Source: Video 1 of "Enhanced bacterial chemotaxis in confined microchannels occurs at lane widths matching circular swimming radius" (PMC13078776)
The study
The authors film E. coli swimming on the bottom surface of lanes of different widths, with and without a linear gradient of the attractant L-aspartate, track the cells, and compare their movement with simulations.

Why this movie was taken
It is an example recording from a 44-µm-wide lane with the gradient (0.05 µM/µm). Cells are wild-type strain HCB1 (AW405) carrying a plasmid that expresses mCherry, so each bright spot is fluorescent bacteria on a dark, noisy background. The attractant is not visible; its source channel is on the right, so up-gradient is rightward. Single panel, grey scale. Lanes are about 160 µm long and 30 µm deep, with PDMS sidewalls; the walls are not labelled in the frames. 20× objective, depth of field 3.7 µm, focused on the bottom glass surface. Recorded at 20 frames per second (50 ms exposure); the file repeats frames (about 450 distinct of 1800), so its playback timing is uncertain. No clock or scale bar; from camera and objective, about 0.33 µm per pixel if not rescaled.

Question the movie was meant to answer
How do the bacteria move in the lane, both near its sides and in its middle, and is there any net movement along the gradient?

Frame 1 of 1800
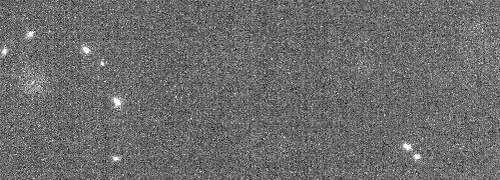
These *E. coli* swim by rotating several flagella. When the motors turn counterclockwise, the filaments bundle and the cell runs; when one or more switch clockwise, the bundle loosens and the cell tumbles to a new heading. Aspartate binding to the Tar receptor lowers CheA kinase activity and so CheY-P, which delays tumbling, while receptor methylation resets the response within seconds. A cell therefore compares present with recent aspartate and lengthens runs that go up-gradient.

Surfaces add a second steering influence. In other work, the counter-rotation of body and bundle near glass bends runs into circles of one handedness, and sidewalls can capture cells and guide them along their length. The experiment asks how this geometry combines with aspartate sensing to produce, or prevent, net drift.

At this instant about eight mCherry-expressing cells lie near the bottom glass, sparse enough that most probably swim independently. Six are toward the low-aspartate end and two, close together, toward the source, so no up-gradient accumulation is evident, though eight cells are too few to judge. Some lie mid-lane and others perhaps near a side. A diffuse glow at the low-aspartate end is probably a cell swimming above the focal plane. Headings and run or tumble states cannot be read from one frame.

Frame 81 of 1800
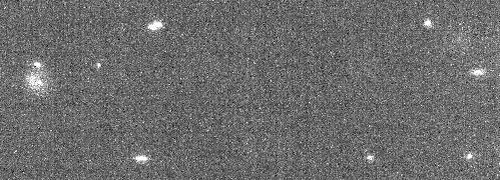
The sides are now guiding cells into two opposing streams. One cell runs about half the imaged lane toward the aspartate source, holding tight to the side on its right. Another enters from the low-aspartate end and follows it, and one of the original source-end pair creeps the same way; its partner blurs out, probably leaving the glass. Along the opposite side, a cell swims down-gradient, again with the wall on its right.

That matches the right-hand bias of *E. coli* over glass known from other work: body and bundle counter-rotate, the resulting torque turns the cell rightward, and a wall on that side stops the circle and holds the cell. Mid-lane, one cell arcs rightward, as expected without a wall. Guidance isn't absolute: one cell reaches the left-hand side and heads up-gradient. Streams this few don't establish chemotactic drift.

The glow near the low-aspartate end stays put, so it is probably a stuck or non-swimming cell, not a swimmer.

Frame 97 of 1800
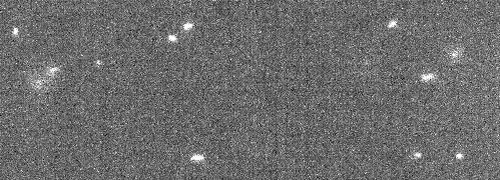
The side-guided streams persist: two cells keep running up-gradient along the right-hand side at similar speed, while another runs down-gradient along the opposite side, also with the wall on its right. Opposed traffic like this needs only wall guidance, and aspartate need not have set either direction.

Correction: the slow cell at the source end now edges down-gradient with the wall on its left, so it isn't part of the up-gradient stream.

On the up-gradient swimmers' left-hand side, a bright spot resolves into two cells. One stays beside the wall while the other veers right, into the lane, as expected if surface torque peels cells off that side. They are not daughters just parting: they swam separately at the start, met at this wall and overlapped. Near the low-aspartate end, a cell arcs rightward. A mid-lane cell near the source instead runs almost straight down-gradient, perhaps slightly farther from the glass.

A blurred cell near the source sharpens, probably descending to the glass. A compact cell also emerges from the persistent glow, probably a blurred swimmer that had entered it from the mouth, so the glow briefly combined two cells.

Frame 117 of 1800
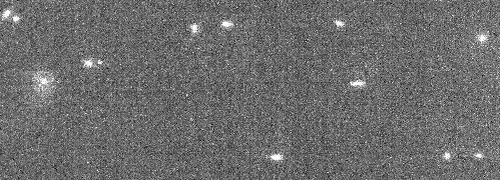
The side streams can pass through each other: on the up-gradient swimmers' right-hand side, the leading cell meets the slow down-gradient cell head-on, they overlap briefly, and two cells separate. Each keeps its direction, and the fast one keeps its pace, so they passed rather than rebounded; the slow one then nearly stalls. The second up-gradient swimmer keeps a steady run along this side, suggesting the wall holds its course straight.

Opposite, a down-gradient swimmer still has its wall on the right, but one cell keeps going up-gradient with the wall on its left. Its neighbour, which I described as peeling away, now turns back toward that wall, weakening my torque explanation; a tumble or interaction with the neighbour could redirect it.

Mid-lane, the straight down-gradient runner stays in focus, so any added height above the glass must be small. The cell that left the glow curves rightward into an up-gradient run. Another blurred swimmer enters and reaches the glow, so traffic continues above the glass.

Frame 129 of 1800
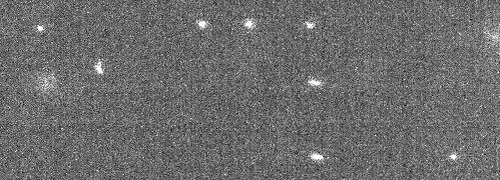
The population exchanges cells through both ends, so drift must be judged from many tracks rather than from how many cells sit near the source. The leading swimmer on the up-gradient side runs out of view at the source end. At the low-aspartate mouth, the cell that had been arcing rightward completes its turn and re-enters up-gradient, so clockwise steering has reversed a departing cell. A second cell appears at the mouth beside it, but moves past the line of the left-hand wall, probably in open space beyond the lane.

The slow cell by the right-hand wall, stalled after the encounter, now edges up-gradient. It had already shifted back and forth before any contact, so wall friction or weak adhesion explains the reversal better than the encounter does.

Opposite, the returning neighbour has rejoined the wall. It follows its partner up-gradient, toward an oncoming down-gradient cell, so the "wrong-handed" wall can also recapture cells. Mid-lane, the down-gradient runner matches the fast wall swimmer's pace and begins a slight right turn. The cell from the glow meets a small, nearly stationary spot, and the two overlap. Near the source, another cell blurs, probably leaving the glass.

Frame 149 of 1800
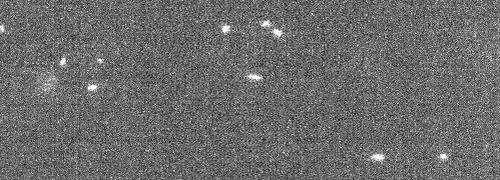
The encounter at the left-hand wall separates stable from unstable wall guidance. The down-gradient cell, wall on its right, meets the leading up-gradient cell head-on; they overlap, then separate with paths and speeds that fit passing rather than rebounding. The down-gradient cell keeps to the wall, while the other emerges displaced rightward into the lane. Contact may have pushed it. Its follower has also drifted inward by one or two micrometres before touching anything, which only partly restores the torque explanation I had weakened, because the same down-gradient cell is now approaching it.

Near the low-aspartate end, the cell that turned back at the mouth arcs rightward again, from an up-gradient heading to one across the lane. The cell from the glow leaves the small, nearly stationary spot behind and curls rightward until it heads down-gradient, so surface circling can reverse a run without needing a tumble. The mid-lane runner bends only slightly, probably because it swims higher above the glass or has a different shape.

By the right-hand wall, the slow cell turns back down-gradient as the fast up-gradient swimmer closes in.

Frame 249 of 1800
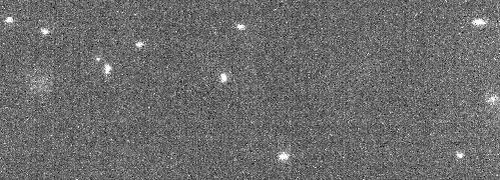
Right-handed surface steering now turns both up-gradient cells that left the left-hand wall back toward low aspartate. The displaced leader arcs across the lane and meets the opposite side already heading down-gradient, with that wall on its left. Its follower also meets the down-gradient swimmer head-on, overlaps it, and then leaves the wall and curls more tightly mid-lane, starting back toward the wall it left. Both departures thus followed head-on contact, so a push may begin the escape; the long rightward curves afterward need surface torque. Wall guidance and circling can undo up-gradient runs, whatever tumble suppression aspartate provides.

Near the small spot, the cell from the glow makes more than one and a half tight clockwise turns, staying almost in place.

The mid-lane runner's slight right bend carries it to the same wall, which aligns it; with the wall on its right it runs out down-gradient ahead of the slower swimmer there. Two more cells enter at the source end along this side. Opposite, the fast swimmer passes the slow cell and leaves at the source end, while the slow one only jitters back and forth, perhaps partly held by the surface. A cell also sharpens near the left-hand wall, probably descending to the glass.

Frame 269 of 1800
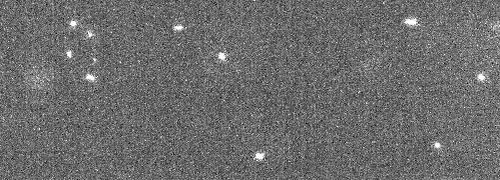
Surface steering now produces clockwise turns in three separate places at the low-aspartate end. One cell bends from up-gradient to across the lane, another from across the lane to down-gradient, and a third from down-gradient toward the wall on its right. A shared handedness fits surface torque better than tumbles, which should turn cells either way.

The wall on a swimmer's right holds it steadily: two elongated cells run down-gradient beside it, covering nearly three times the distance of either cell on the opposite side. There, both cells head down-gradient with the wall on their left; one peels rightward into the lane, but the other stays, so escape is not immediate. The circling follower continues toward the wall it left.

Two blurred cells sharpen as they descend to the glass; the one near the source veers slightly left, so the bias isn't absolute. Most clear movement is momentarily down-gradient, too brief to measure drift.

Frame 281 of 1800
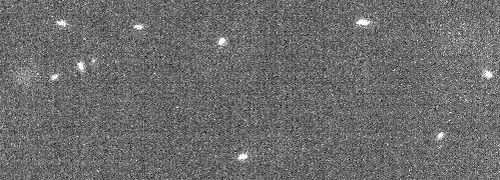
Right-handed surface torque now turns cells in both directions along the gradient, so circling by itself favours neither end. The swimmer that peeled off the wall on its left makes a tight clockwise turn and now heads up-gradient, and another near the source bends right into an up-gradient heading. At the low-aspartate end, one cell turns from across the lane to down-gradient, and its neighbour from down-gradient to across the lane.

The two elongated cells keep running beside the wall on their right. Another cell closes obliquely on a slower one there; they overlap and only one remains distinct, so they may be superimposed or one may have left the glass. Opposite, the remaining down-gradient cell wobbles inward but returns, still held by the wall on its left. The mid-lane follower heads almost straight across.

The low-aspartate glow shifts a few micrometres down-gradient. That is far slower than any swimmer, so it is probably a non-swimming cell drifting above the glass rather than one stuck in place.

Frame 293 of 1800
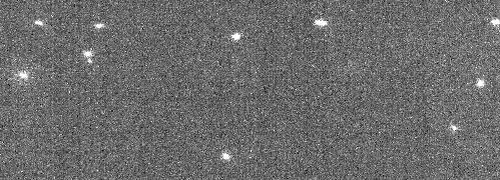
The swimmers' clockwise surface circling is now closing into near-complete loops. The follower that left the wall on its left climbs back toward it and bends right into an up-gradient heading, so a full turn has returned it close to its starting heading with little net progress. Near the source, one cell swings right from an up-gradient heading to one across the lane, while another heads obliquely up-gradient and straightens. At the low-aspartate end, two more cells bend rightward, one of them skimming past a small, almost stationary spot that is probably a stuck cell.

The wall on the right still turns swimming into transport: three cells run straight down-gradient beside it, the faster middle one gaining on the leader, and a fourth enters at the source end. Opposite, the cell with the wall on its left covers less than half the faster cells' distance.

The glow hardly moves as a swimmer crosses it, as expected if it is a separate, non-swimming cell.

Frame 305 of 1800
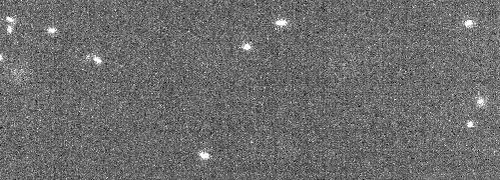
The lane mouth at low aspartate shows that the cells bring their right-handed steering in from outside. A newcomer appears from beyond the line of the down-gradient swimmers' wall, curves from up-gradient to across the lane, and crosses close to the departing leader without visible rebound. As the leader reaches the mouth, it bends slightly right, probably because the wall no longer blocks its turn.

Even the stabilizing wall leaks: the fast swimmer behind drifts slightly inward, while the other two stay aligned. Opposite, the slower cell still holds the wall on its left. Mid-lane, the follower leaves its up-gradient heading and turns across the lane, beginning another loop and fitting sustained surface torque. The small cell near the source instead veers left, perhaps after reorienting.

Correction: the supposedly stuck small spot shifts and dims as its neighbour turns clockwise around it, so it may be loosely attached or dragged. The glow remains after the swimmer crossing it leaves, supporting a separate source.

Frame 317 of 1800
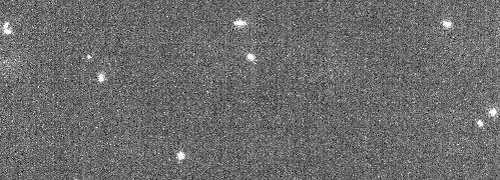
Wall guidance keeps swimmers on course, while individual cells differ in how fast they use it. Of the cells running down-gradient with the wall on their right, the elongated one holds its line steadily, yet the one behind covers only about half as far. That matches the cell opposite with the wall on its left, so the speed gap I noted between the sides probably reflects cell differences, such as flagellar propulsion or height above the glass.

At the low-aspartate mouth, the departing leader bends right, as expected once the wall ends. The newcomer curves from across the lane to down-gradient and exits. The down-gradient cell that had been bending right at the mouth keeps turning clockwise through the lane's edge, comes back and overlaps the third wall swimmer, so circling can return a cell that was leaving; the outcome isn't yet visible. Two mid-lane cells keep turning clockwise, one leaving the small spot behind, which again looks anchored. Near the source, two cells edge up-gradient, too few to indicate drift.

The glow drifts slowly down-gradient and sideways, so it is probably a cell free above the glass rather than one fixed in place.

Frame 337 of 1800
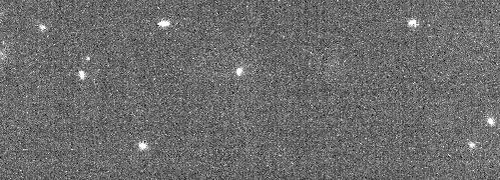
Wall guidance now breaks down for two swimmers that have the wall on their left, as expected when surface torque turns cells rightward. The down-gradient cell that had kept such a wall finally slants into the lane, so that side only delays its escape. At the low-aspartate mouth, the overlap resolves into one up-gradient swimmer, which also begins edging inward. Its opposing partner has probably passed it and exited. Opposite the peeling cell, both down-gradient swimmers with the wall on their right stay aligned, the elongated one still about twice as fast.

Clockwise circling continues mid-lane: the follower bends from across the lane to obliquely down-gradient, and the swimmer beside the small, stationary spot curves through down-gradient and back toward the nearer wall. Near the source, one cell loses its up-gradient heading in a right turn, while its slower neighbour makes a small left turn, perhaps through a tumble or a loose surface contact. No net up-gradient movement is evident. The glow drifts toward the mouth, supporting a cell moving above the glass.

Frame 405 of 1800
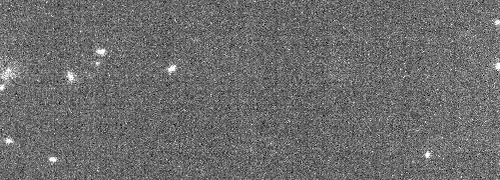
Surface torque now completes a tight loop: the swimmer beside the small spot makes more than one clockwise turn around it. Circling keeps this cell in place, so swimming yields little progress along the aspartate gradient. The two cells that had the wall on their left also veer right. The down-gradient one bends across the lane, and the up-gradient one crosses it with a blurred swimmer that sharpens as it reaches the glass. After a near-overlap both turn down-gradient, one joining the opposite wall on its left; which is which is uncertain.

The stabilizing wall carries the elongated cell out at low aspartate, but the slower swimmer behind slows, blurs and fades, probably escaping upward from the glass. Near the source, one cell zigzags, perhaps by tumbling, while its neighbour reverses and exits up-gradient. Two cells appear there.

Correction: the mid-lane follower now runs almost straight down-gradient, so its circling wasn't sustained; greater height or weaker torque could explain this.

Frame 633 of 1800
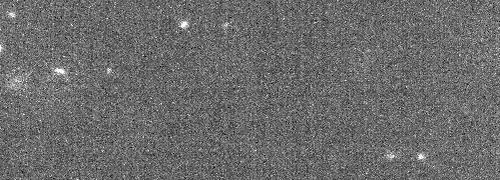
Surface torque now bends three swimmers into wide clockwise loops that undo their progress along the gradient. One enters mid-lane from low aspartate, arcs up-gradient and across, and returns to the mouth in a circle about 30 µm wide. Another sharpens beside the left-hand wall heading up-gradient, crosses the lane, turns down-gradient short of the opposite wall and comes back to the left-hand wall nearer low aspartate. Near the source, the slow cell peels off the wall on its left, circles once and rejoins it.

The "wrong" wall can still hold. A cell slants in from the mouth, aligns with the wall on its left and runs up-gradient for more than two-thirds of the lane, out at the source end. It meets a down-gradient swimmer head-on and passes at unchanged pace; its partner then blurs and fades, probably lifting off the glass.

One cell leaves the right-hand wall and crosses almost straight to the source end, even bending slightly left, so torque does not steer all cells equally. The former mid-lane follower reaches the left-hand wall and only creeps up-gradient along it. Two cells remain near the source, no sign of accumulation.

Correction: the glow shifts back and forth without leaving, and the small spot also shifts slightly, arguing against rigid anchoring.

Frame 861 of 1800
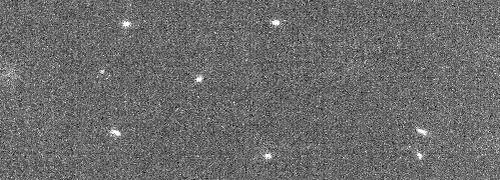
Turning right off a wall now moves swimmers from one track to another. A cell from the source runs down-gradient with the wall on its left, peels rightward, crosses the lane and reaches the opposite side. There it probably continues down-gradient with the wall on its right; the handover is hidden briefly by a slow cell. The cell that had circled at the mouth joins the left-hand wall and runs up-gradient, veers off to the right, closes another loop back to that wall farther down-gradient, then runs and veers off again. The wall on the left thus catches and releases the same cell repeatedly, and each loop costs it ground.

Still, one cell covers the whole lane down-gradient with the wall on its left, so escape is not inevitable. Two cells make long up-gradient runs with the wall on their right, yet both drift inward before leaving at the source end, against the torque; a small tumble or a mis-aim could explain this. Mid-lane, one swimmer crosses almost straight from source to low aspartate.

The slow cell near the source moves back and forth with little progress, so wall contact alone does not guarantee transport; weak propulsion or surface adhesion are possible causes. Only two cells are now near the source. The small spot and glow barely move.

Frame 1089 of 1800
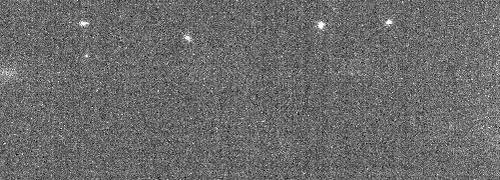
The cells again use both walls as tracks, and wall-guided swimmers at different paces can overtake as well as meet. The cell that has looped repeatedly turns clockwise once more, grazing the small spot, and reaches the left-hand wall. With the wall on its left, it runs up-gradient, passes a down-gradient cell that has drifted slightly inward, and overtakes a slower, brighter cell going the same way, so contact need not stop a run. The bright one backs up, creeps forward and slips back again, probably from weak propulsion or surface drag.

Opposite, two cells run up-gradient with the wall on their right and leave at the source end, where the slow cell creeps out too. A third turns left off this wall, against the torque, and crosses to the source end by the other side; a tumble is a possible cause. That side is then empty. Another cell crosses from it at low aspartate, reaches the left-hand wall and turns right off it. All four clear swimmers now lie near that wall, yet none has gathered at the source, so wall transport is not producing visible accumulation.

Correction: the small spot creeps several body lengths toward the nearer wall, so it is drifting or feebly motile rather than held in place.

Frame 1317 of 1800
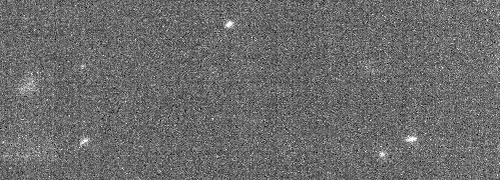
Wall contact carries some swimmers while others barely advance. With the wall on its left, one cell sustains an up-gradient run over most of the imaged lane at nearly constant pace, so even the less favoured side supports long transport. It passes the bright slow cell, which ends farther down-gradient after small back-and-forth movements. Ahead of it, the cell that had overtaken the bright one stops, reverses down-gradient, meets the runner and fades, probably leaving the glass.

Surface torque makes another cell use both walls. From beside the left-hand wall it turns right across the lane, follows the opposite wall down-gradient on its left for about 45 µm, peels off rightward and crosses back to the low-aspartate mouth. A second cell makes a clockwise U-turn back to the left-hand wall.

By the right-hand wall, a cell at the low-aspartate end nearly stalls, its body swinging from along the wall to across it before it edges inward. Partial surface attachment or an unsettled flagellar bundle could do this. Ahead of it, a blurred swimmer sharpens beside the same wall, probably descending to the glass, and runs up-gradient, ending slightly inward. Cells still come and go without collecting near the source.

The glow brightens and dims, probably a cell changing height. Correction: the small spot now creeps away from the nearer wall, so its movement looks like drift rather than directed swimming.

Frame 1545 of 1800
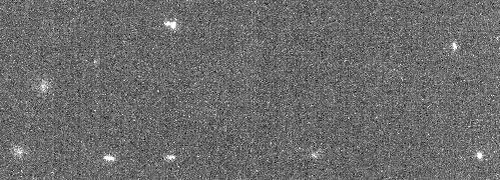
The wall on a swimmer's right turns entry into up-gradient transport. Two cells from the low-aspartate mouth slant into that side, align and run toward the source at nearly equal pace. The cell that had stalled and edged inward there rejoins the same wall first and then runs to the source end, so its stall was a passing interruption, perhaps of its flagellar bundle or surface contact.

Near the source, another cell makes a wide clockwise loop, leaving this wall, crossing the lane, bending up-gradient beside the opposite side and returning. Surface torque explains the handedness. Back at its first wall, the cell moves off down-gradient with the wall on its left, so its brief up-gradient progress is lost.

Opposite, an elongated cell runs fast down-gradient with the wall on its right, shifts a few micrometres inward, and passes the bright slow cell and a dimmer one without stopping. It closes back toward the wall and then blurs, probably lifting off the glass. The slow cell first creeps up-gradient, then farther down, until the dim cell reaches it. Traffic in both directions continues, with only two cells near the source, so accumulation still isn't evident.

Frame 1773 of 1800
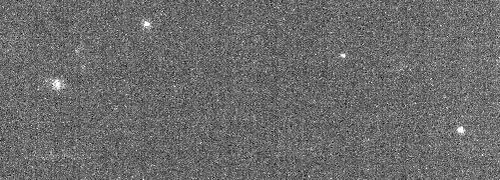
Surface torque closes more clockwise loops. The bright cell, overlapping a dimmer one at the wall, leaves it, heads up-gradient into the lane, turns across and then down-gradient, and returns close to its starting point on the same wall. Its up-gradient progress is erased without contact from the opposite wall. The dimmer cell runs on up-gradient with the wall on its left, then peels off into a loop of its own. Near the source, the slow cell leaves the wall and makes several tight clockwise circles almost in place. Correction: such active swimming argues against weak propulsion in the bright cell; its earlier back-and-forth movement was more likely surface drag.

Wall guidance instead produces transport. Two cells run up-gradient in single file with the wall on their right and reach the source end. Opposite, a cell from near the source slants into that wall, aligns with it on its right and runs steadily down-gradient to the far mouth.

The up-gradient track then empties partly because its swimmers leave the glass: two new entrants and an opposing down-gradient cell all blur and fade near the low-aspartate end, around where they meet. Only one clear cell remains near the source, so opposing streams still show no accumulation; measuring a small net drift needs many tracks. The glow sharpens, probably a cell nearing the glass.

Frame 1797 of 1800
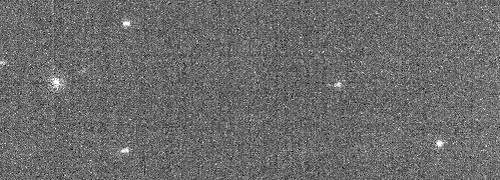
Wall guidance and clockwise surface circling keep working separately to the end. A blurred cell sharpens near the low-aspartate end, probably settling onto the glass, and runs up-gradient with the wall on its right, refilling that track. It drifts slightly inward as it goes, so this hold is imperfect. Opposite, the bright cell that had looped now slides steadily down-gradient with its wall on the right, though at only about a quarter of that pace.

Two other cells turn rightward, as surface torque predicts: a dim mid-lane one bends from across the lane to down-gradient, and the circling cell near the source heads toward its wall, then turns down-gradient a few micrometres short of it. Another dim swimmer runs nearly straight out at low aspartate, while the small spot and glow barely move.

The movie ends with traffic both ways and no visible accumulation at the source. Aspartate may still bias which runs last longer, but only many tracks could reveal that.

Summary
*E. coli* steer by aspartate sensing, which prolongs up-gradient runs, and by hydrodynamics at surfaces. Near glass, counter-rotation of cell body and flagellar bundle makes cells circle clockwise, that is, turn rightward (PMC4438609); a wall on the right blocks that turn and guides them. The mechanism comes from other work, but the movie's paths fit it. Times are frame numbers because playback timing is uncertain.

By frame 81, opposing streams ran along the two sides, mostly with the wall on the swimmer's right. At 149–249, two up-gradient cells left the wall on their left, each after meeting the same oncoming swimmer, and curved back down-gradient. Clockwise looping recurred throughout: tightly around one spot (149–405), widely across the lane (405–904, 1317–1545) and in place near the source (1545–1773). Some cells still made long runs on the less favoured wall (466–571, 607–730, 1081–1228). Cells entered, left and changed height throughout, with no visible build-up near the source.

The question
Partly answered. Near the sides, cells align and travel long, straight paths. Paths beside a wall on the right total about 2.6 mm, against 1.3 mm with the wall on the left, and cells turn off into the lane about three times less often per distance. The two sides therefore carry opposite net traffic: up-gradient along one, down-gradient along the other. In the middle, 21 of 34 sufficiently long tracks turned clockwise by more than 45° and none counterclockwise by that much; the rest ran nearly straight.

Net movement along the gradient is not resolved. Tracked cells crossed the lane's midpoint 21 times up-gradient and 19 times down, and their mean velocity along the gradient was about 2% of swimming speed. So few cells cannot exclude a small bias; many tracks and a no-gradient control are needed.

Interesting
1. Some cells stalled or jittered by a wall, then swam actively: one stalled before 1317, then ran to the source end by 1477; the bright slow cell looped by 1745. Transient flagellar adhesion or surface drag could interrupt transport. The stalls and recoveries are clear; their cause is not. Label flagella, and compare adhesion-deficient mutants and passivated walls.

2. Turning varied: one cell looped tightly (149–405) while others ran nearly straight or slightly leftward mid-lane (97–149, 463–595). Height above glass, cell length or bundle torque could set curvature. I am sure of the variation, not its source. Measure height by TIRF or 3D tracking alongside cell length, using smooth-swimming *cheY* mutants to exclude tumbles.

3. Opposing wall swimmers usually passed rather than rebounded, but meetings may trigger wall escape. Two cells left the wall on their left just after passing the same swimmer (142–169), and others blurred and probably lifted off the glass after or near meetings (499, 1183, 1669–1696). Passing is fairly certain; causation is a guess, since cells also leave walls unprompted. Mix two fluorescent strains, image faster, and vary density.

